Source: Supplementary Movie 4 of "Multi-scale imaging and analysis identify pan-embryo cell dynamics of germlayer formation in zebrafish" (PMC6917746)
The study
The authors image whole, living zebrafish embryos with a custom four-lens light sheet microscope, assign cells to germlayers with fluorescent reporters, and track them through gastrulation to ask how cells of each layer move.

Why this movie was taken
It shows the cell tracks of all layers merged in one view. It is a rendering of computer-extracted tracks, not raw fluorescence. The embryo is otherwise wild type and carries three reporters: h2afva-mCherry (all nuclei), mezzo:eGFP (mesendoderm) and sox17:H2B-tBFP (endoderm). Cyan: epiblast, meaning cells without the mesendoderm marker (late: prospective ectoderm). Red: mesendoderm. Yellow: endoderm; some yellow spots may be non-specific signal. Filled circle: current cell position; trail: the previous 10 time points (20 min). Whole-embryo turning was removed computationally by registration. The bar below shows 4 to 14 h post-fertilisation (hpf); 195 frames, so about 3 min per frame if evenly spaced. No scale bar; view orientation is not labelled.

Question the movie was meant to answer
Where are the cells of each layer over time, and how do they move across the whole embryo?

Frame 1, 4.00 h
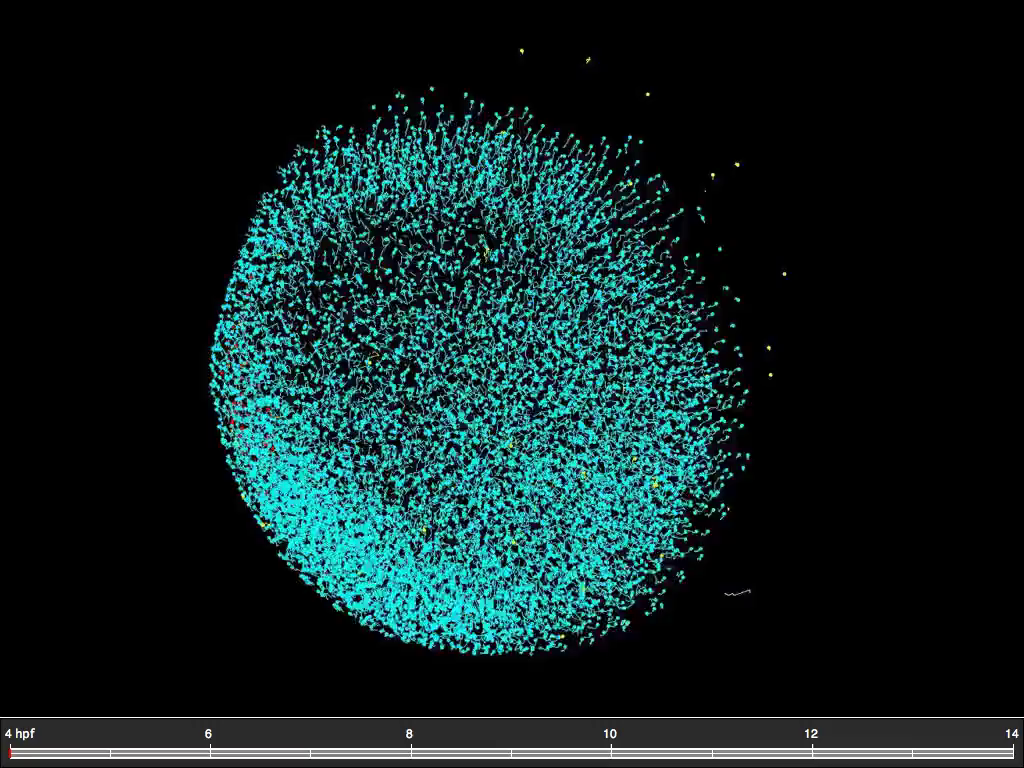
A zebrafish embryo at this age is a cap of blastoderm cells sitting on one large yolk cell. Beneath the deep cells, the yolk syncytial layer supplies Nodal signals and helps pull the cap toward the vegetal pole (epiboly); an enveloping layer covers the outside. In earlier work, Nodal from the margin switches on mesendoderm genes such as mezzo, and the cells receiving the strongest signal go on to express sox17 as endoderm. These cells then internalise, while the epiblast stays outside and later forms ectoderm. Tracking every nucleus with its reporter identity asks how each layer's movements build the body axis.

Right now nearly all cells are still mezzo-negative, as expected before or just at the onset of germ-layer specification. A few mesendoderm-labelled cells appear on one flank, perhaps the first Nodal responders. The scattered sox17 spots, some lying beyond the cell sheet, come too early for endoderm and are probably non-specific. Cells along the sparser edge lead their trails outward, away from the dense region, so the blastoderm is already spreading, consistent with early epiboly. That edge is probably the advancing margin. The cap seems to be seen tilted, with the animal pole somewhere on the near face; dorsal cannot yet be identified. Interior trails are short and less aligned, suggesting local mixing.

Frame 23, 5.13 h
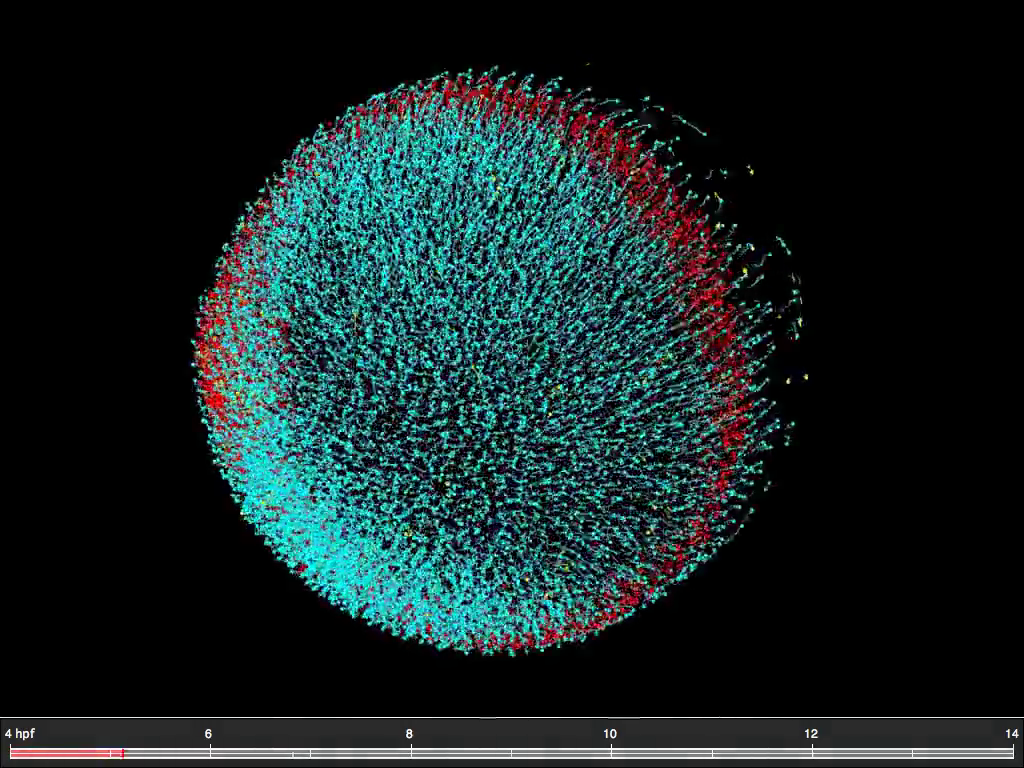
The margin is now being specified as mesendoderm. Mezzo-positive cells multiply first on the flank where the earliest ones sat, then from about 4.6 h appear along the opposite edge, and by 5.13 h they form a band around most of the visible margin. The band arises too quickly for cells to have migrated round from the first patch, so cells are switching the reporter on in place, as expected if they are responding to marginal Nodal. The early flank may be dorsal, because maternal β-catenin is known to start Nodal expression there first, but this is not yet proven.

Meanwhile epiblast trails have become longer and fan outward from a thinning centre, as epiboly spreads the sheet, probably through radial intercalation over the doming yolk. The band encircles this centre, so the animal pole lies near it, facing us. Mezzo-negative nuclei outside the band may be enveloping-layer or yolk syncytial nuclei. Internalisation is not evident yet.

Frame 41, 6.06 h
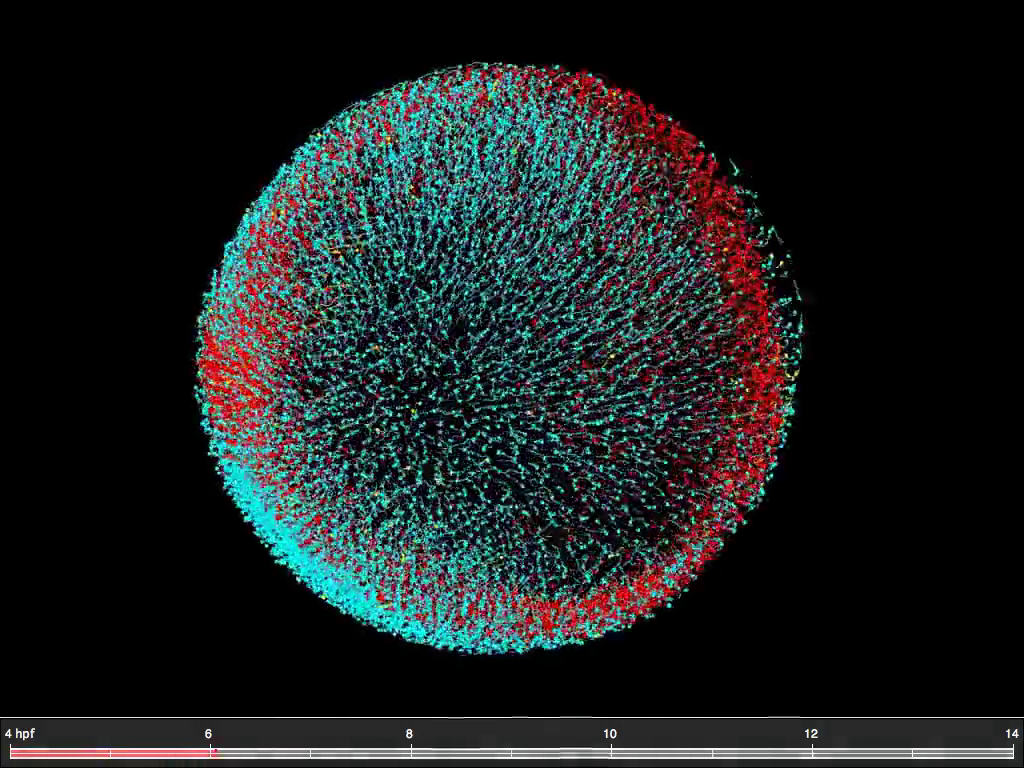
Gastrulation is probably now under way: the mesendoderm appears to be turning inward beneath the epiblast while epiboly continues. The mezzo-positive band thickens and reaches the embryo's visible outline, as expected near 50% epiboly. From about 5.6 h, scattered mezzo-positive cells also appear on its animal side, becoming numerous by 6.06 h, while neighbouring epiblast trails still run outward. On the early-expressing flank, mezzo-positive cells now lie inside a rim of epiblast, where earlier they reached the outer edge. Together these suggest a two-layered germ ring, with internalised cells starting toward the animal pole. Some scattered cells could instead be newly switching on mezzo, since the merged view does not resolve depth.

Epiblast cells thin out around the animal pole and keep long radial trails, so the sheet is still spreading. The concentrated mesendoderm on the early flank fits a forming shield, but dorsal remains unproven. A few sox17-labelled tracks near that flank could be early endoderm, though non-specific signal is still possible.

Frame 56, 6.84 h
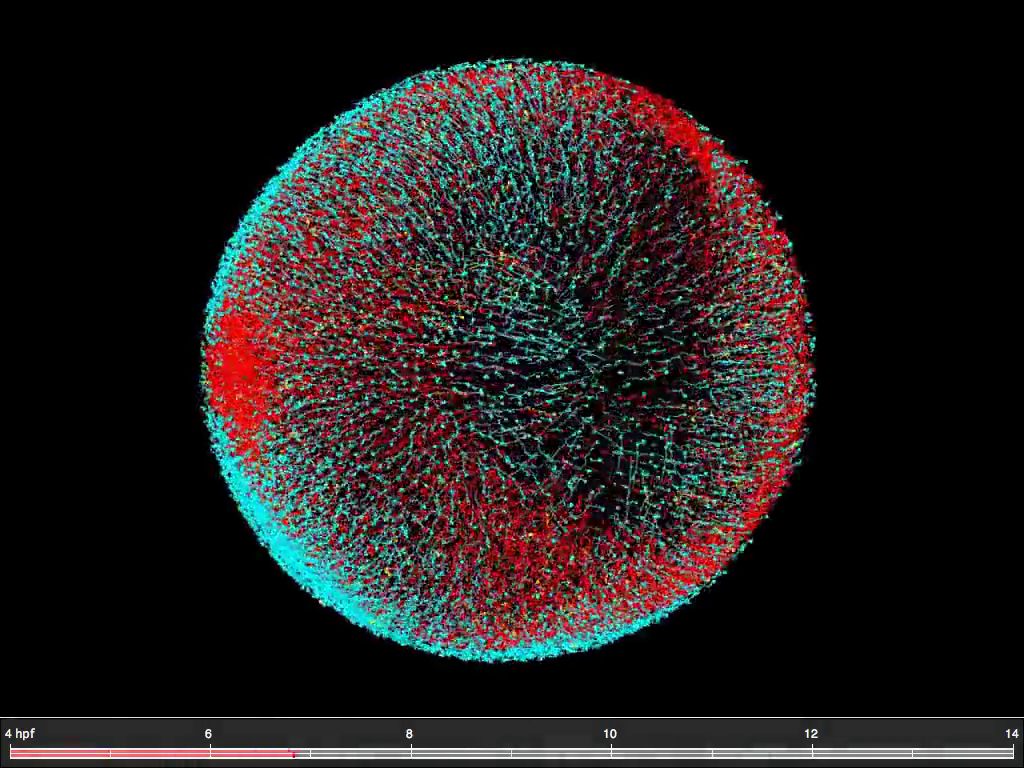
The margin is now moving over the yolk's far half, so two processes probably overlap in this see-through view. On the near face, epiblast trails still fan out from a centre near the animal pole as the cap thins. Elsewhere, mezzo-positive and mezzo-negative trails run inward and converge on a second focus, a shrinking mezzo-poor area away from the early-expressing flank. The mezzo-positive front sweeps in fastest from that flank after about 6.5 h. Such a straight, coherent advance fits the dorsal margin closing over the vegetal yolk better than crawling under the animal cap. Internalised cells do move toward the animal pole: the paper's section through the body axis shows an inner mesendoderm layer beneath epiblast on both flanks, but none at the pole itself.

A compact mezzo-positive cluster now stands out on the early flank, as a shield or early prechordal plate might. Mesendoderm was already dense there; the cluster emerges mainly because mezzo-negative tracks above it become rare, through thinning or because a strong mezzo signal changes how they are classified.

From about 6.3 h, a loose group of sox17-labelled cells leaves this flank on long, straight trails near the sweeping front. Dorsal forerunner cells, which express sox17, are known to lead the dorsal margin this way (PMC4958335). This supports a dorsal flank, though their identity is unproven.

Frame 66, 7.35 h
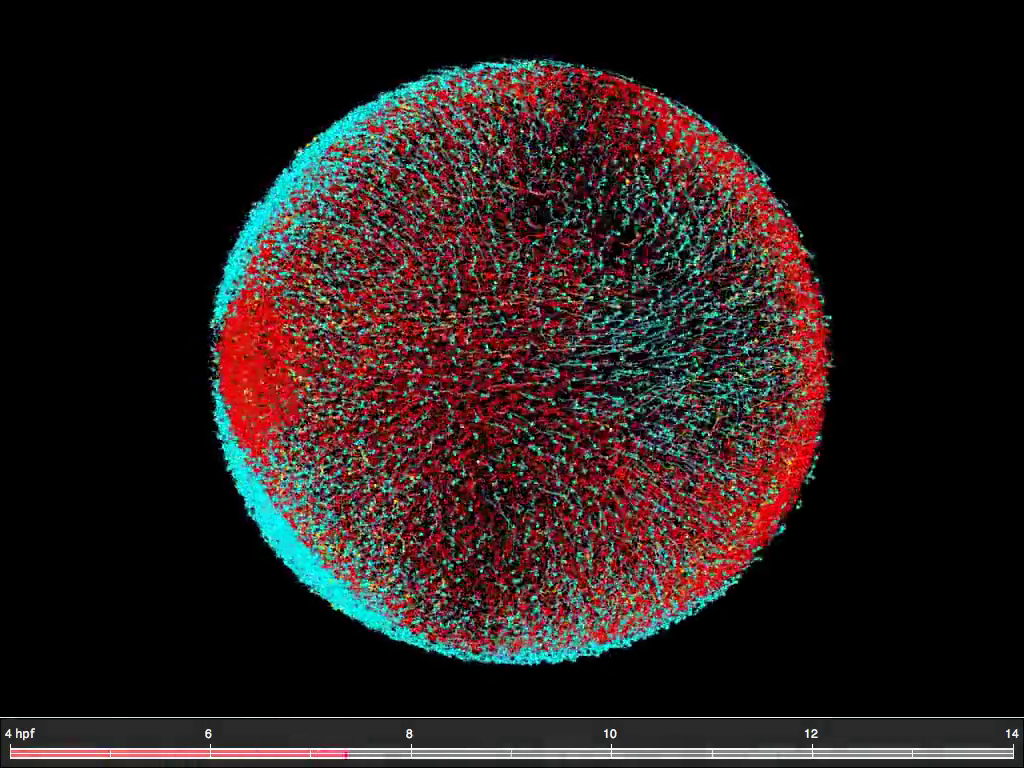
The blastoderm margin keeps closing over the yolk, led from the probable dorsal side. Between 7.09 and 7.35 h the mezzo-positive front crosses the middle of the embryo, and the remaining mezzo-poor area shrinks and shifts away from the compact cluster, because the front on the cluster's side advances faster than the opposite one. Mesendoderm trails point into this area from several sides, as expected of a closing ring. The paper's axial section agrees: dorsal mesendoderm has moved far toward the vegetal pole, while epiblast alone still covers the animal pole. The filling seen here therefore does not mean that mesendoderm has crawled under the whole cap; near and far faces are superimposed.

Epiblast packs more densely along the margin on both sides of the cluster. In zebrafish, cells converge toward dorsal at about this stage, so the cluster is probably the shield side. The opposite margin also becomes a denser mesendoderm band, as a germ ring going all the way round would.

Sox17-labelled tracks have become several times more numerous than at 6 h, along both flanks. One group still runs straight across from the cluster's flank near the advancing front; many others have shorter, less aligned trails, plausibly endoderm starting to disperse. Some non-specific signal remains possible.

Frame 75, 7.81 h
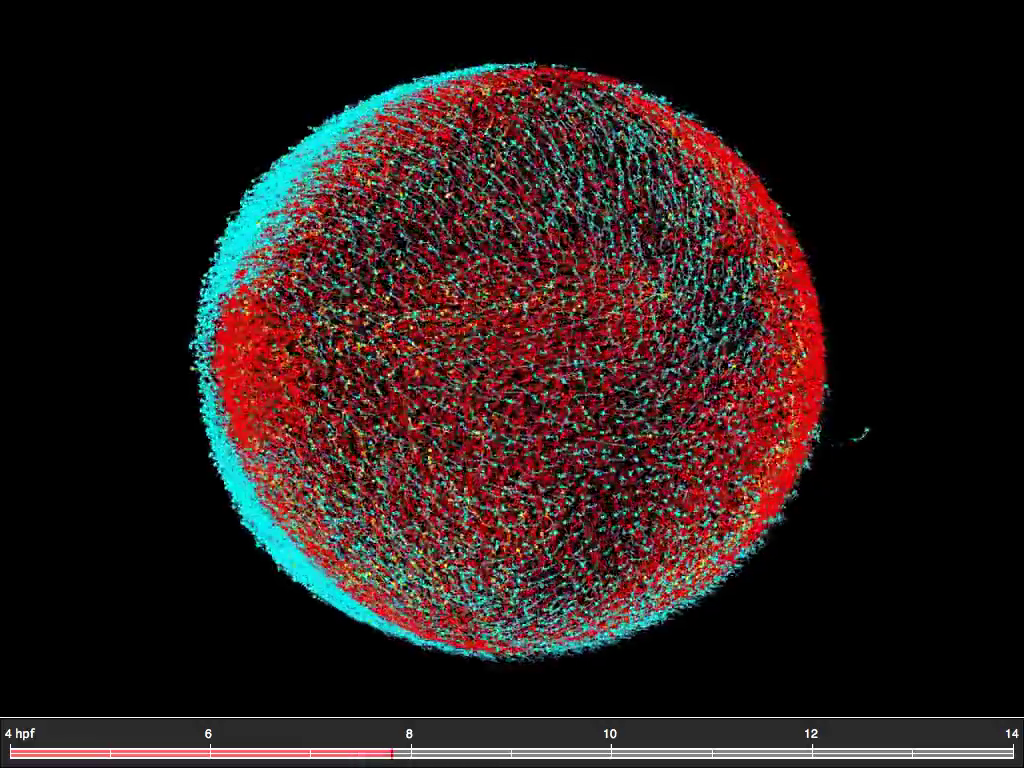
Marginal mesendoderm has now closed over most of the yolk, and endoderm is probably detectable within it. Mezzo-positive cells fill almost the whole projection, leaving only a narrow mezzo-poor crescent beside the flank opposite the cluster. Both faces contribute to this picture. In the paper's axial section, mesendoderm runs from the cluster down the dorsal side past most of the yolk and reaches part-way up the opposite side, but the animal pole is still epiblast only. So the filling mainly reports the vegetal margin closing, not mesendoderm spreading beneath the whole animal cap.

Sox17-labelled tracks become more frequent, with a loose streak along the midline running from the cluster toward the crescent, and another concentration at the opposite margin. The streak continues the group that ran with the advancing front, so it may hold dorsal forerunner cells and midline endoderm. Scattered tracks elsewhere fit endoderm, which other work describes as spreading over the yolk by a random walk before converging (PMC5450312). Non-specific signal remains possible.

Epiblast still packs densely on both sides of the cluster and forms a thicker continuous rim outside it, consistent with epiboly and perhaps dorsal convergence. From about 7.5 h, epiblast trails also swing from radial to a broad swirl around the near face. Such a coordinated turn may reflect residual rotation as much as migration.

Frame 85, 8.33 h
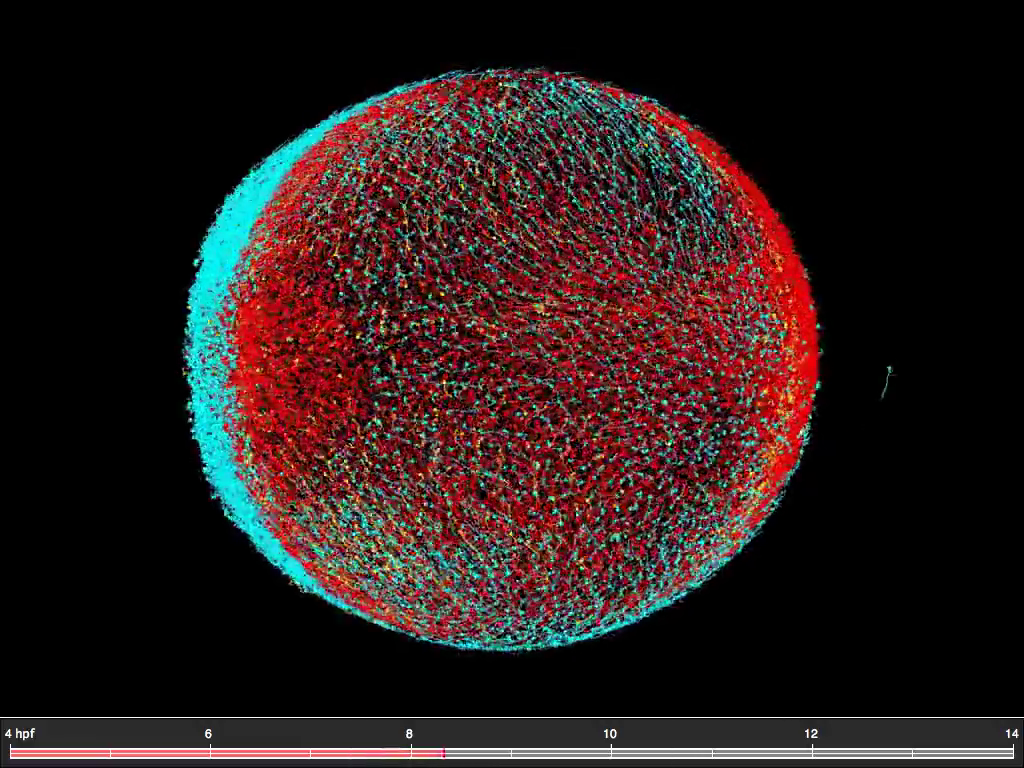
The mezzo-positive cluster is advancing toward the animal pole as a broad, rounded field, as prechordal plate would. In the paper's axial section its front moves from about 40° from the pole near 7.3 h to about 25° by 8.3 h, so real migration contributes. The cluster is also leaving the embryo's visible edge, and reduced foreshortening makes it look wider and looser. Residual turning, suggested by epiblast trails that still swirl across the near face around 8 h, may add to this.

Behind the cluster, the dense epiblast rim widens steadily from about 7.9 h, as cells gather on what is probably the dorsal side. The last mezzo-poor crescent disappears by about 8.2 h. Around 8 h, zebrafish embryos usually approach 75% coverage of the yolk; the section still shows a gap on the vegetal side, hidden here behind mesendoderm on the other face.

Sox17-labelled tracks now show order. Many on both flanks have long oblique trails, with most heads leading toward the midline and the cluster's side, densest along one flank. This fits endoderm switching from dispersal to dorsal convergence, which other work places at about 75% epiboly (PMC5450312). The midline streak persists but is partly masked by mesendoderm.

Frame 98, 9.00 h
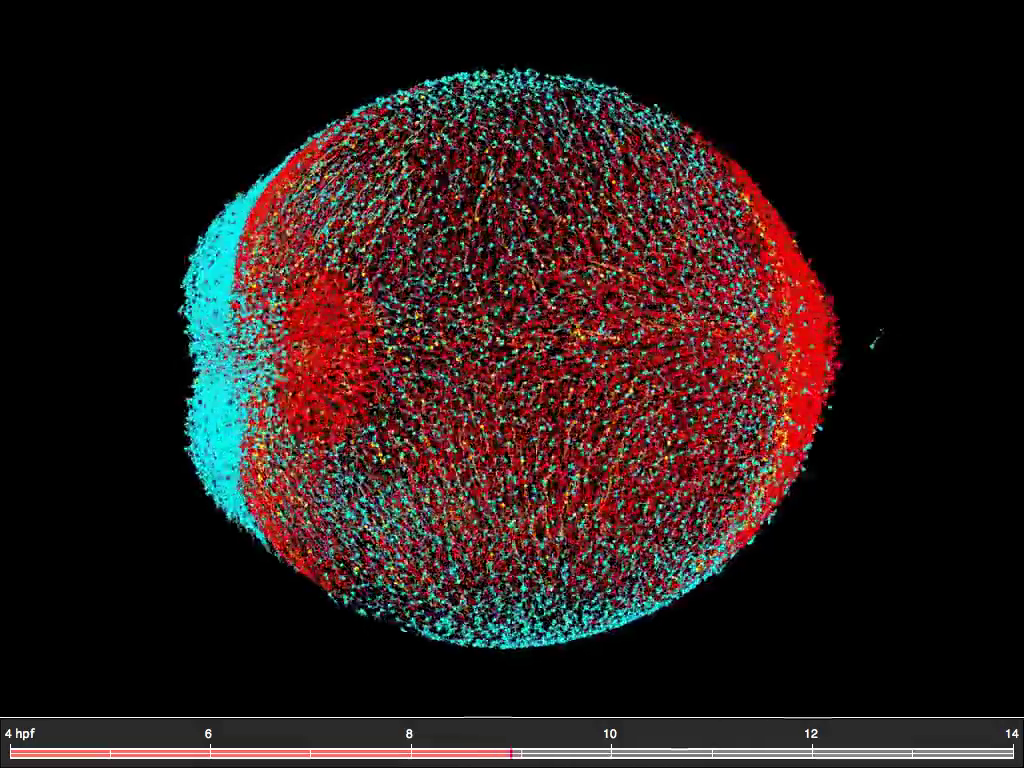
The leading axial mesendoderm now behaves like a prechordal plate, migrating as a compact group. The mezzo-positive cluster narrows, has a sharp outline and advances inward, with a widening epiblast-filled gap behind it by 8.9-9.0 h. Mezzo-positive cells on either side stay near the edge, so whole-embryo tilt cannot explain the separation. In other work, prechordal plate cells migrate toward the animal pole as a cohesive group that depends on E-cadherin turnover (PMC7609436).

The thick epiblast outside the cluster shortens from a long arc into a paired mound with a midline notch, clearest from 8.9 h. This fits neural plate converging on the midline, so this flank is now very probably dorsal.

Mesendoderm and endoderm are converging too. Most mezzo-positive trails run across the cluster's axis toward the midline, the mesendoderm field at mid-embryo is about a fifth narrower than at 7.8 h, and sox17-labelled trails on both flanks also lead mainly toward the midline. Because the body axis curves around the yolk, much of this flow is probably on the far, dorsal side, seen through the near face.

Across the embryo, mesendoderm bulges into a tapered end lined by sox17-labelled tracks. The paper's axial section shows the margin closing over the yolk at about this time, so the bulge is probably the closing margin. Epiblast thickens along both sides, consistent with flow toward dorsal.

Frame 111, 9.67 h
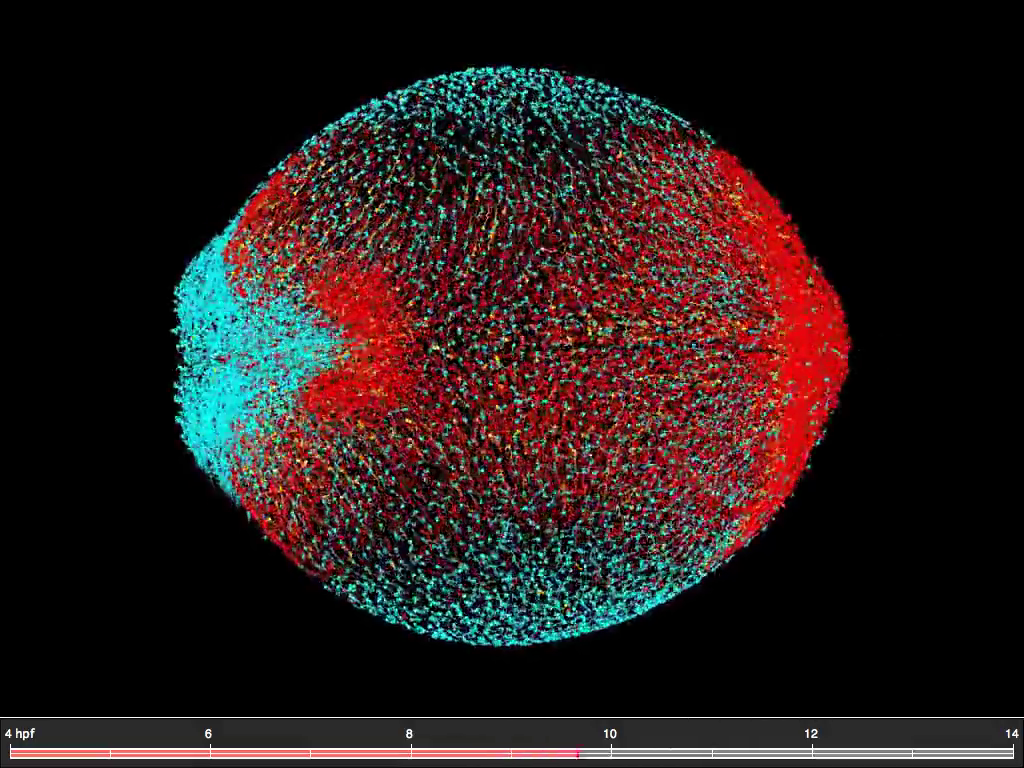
The prechordal plate keeps advancing while the anterior neural plate probably slides over it from behind. The mezzo-positive cluster's front creeps forward, and mezzo-negative cells pour along the midline over its rear. This wedge appears by 9.2 h, notches the cluster by 9.36 h and deepens until the visible mesendoderm forms a crescent. The notch is mostly masking: in the paper's separated tracks, mesendoderm is as dense beneath the wedge as ahead of it. Neural cells thus overlie the prechordal plate rather than displacing it. Head mesendoderm is known to extend ahead of the forebrain as the polster, and the crescent is probably its uncovered front. The wedge joins the paired epiblast mounds and partly fills their notch, supporting dorsal convergence.

Convergence is now the main movement in the trunk. The mesendoderm field at mid-embryo narrows by more than a third in 40 minutes, its trails pointing toward the midline, and both flanks are left mostly to epiblast. This narrowing field is probably dorsal tissue on the far side, while the near face, spanning the animal pole and ventral side, keeps a thin epiblast layer.

At the opposite end the mesendoderm band widens, as the closing margin becomes the future tailbud. Sox17-labelled tracks also draw toward the midline, along a thin streak and at both ends.

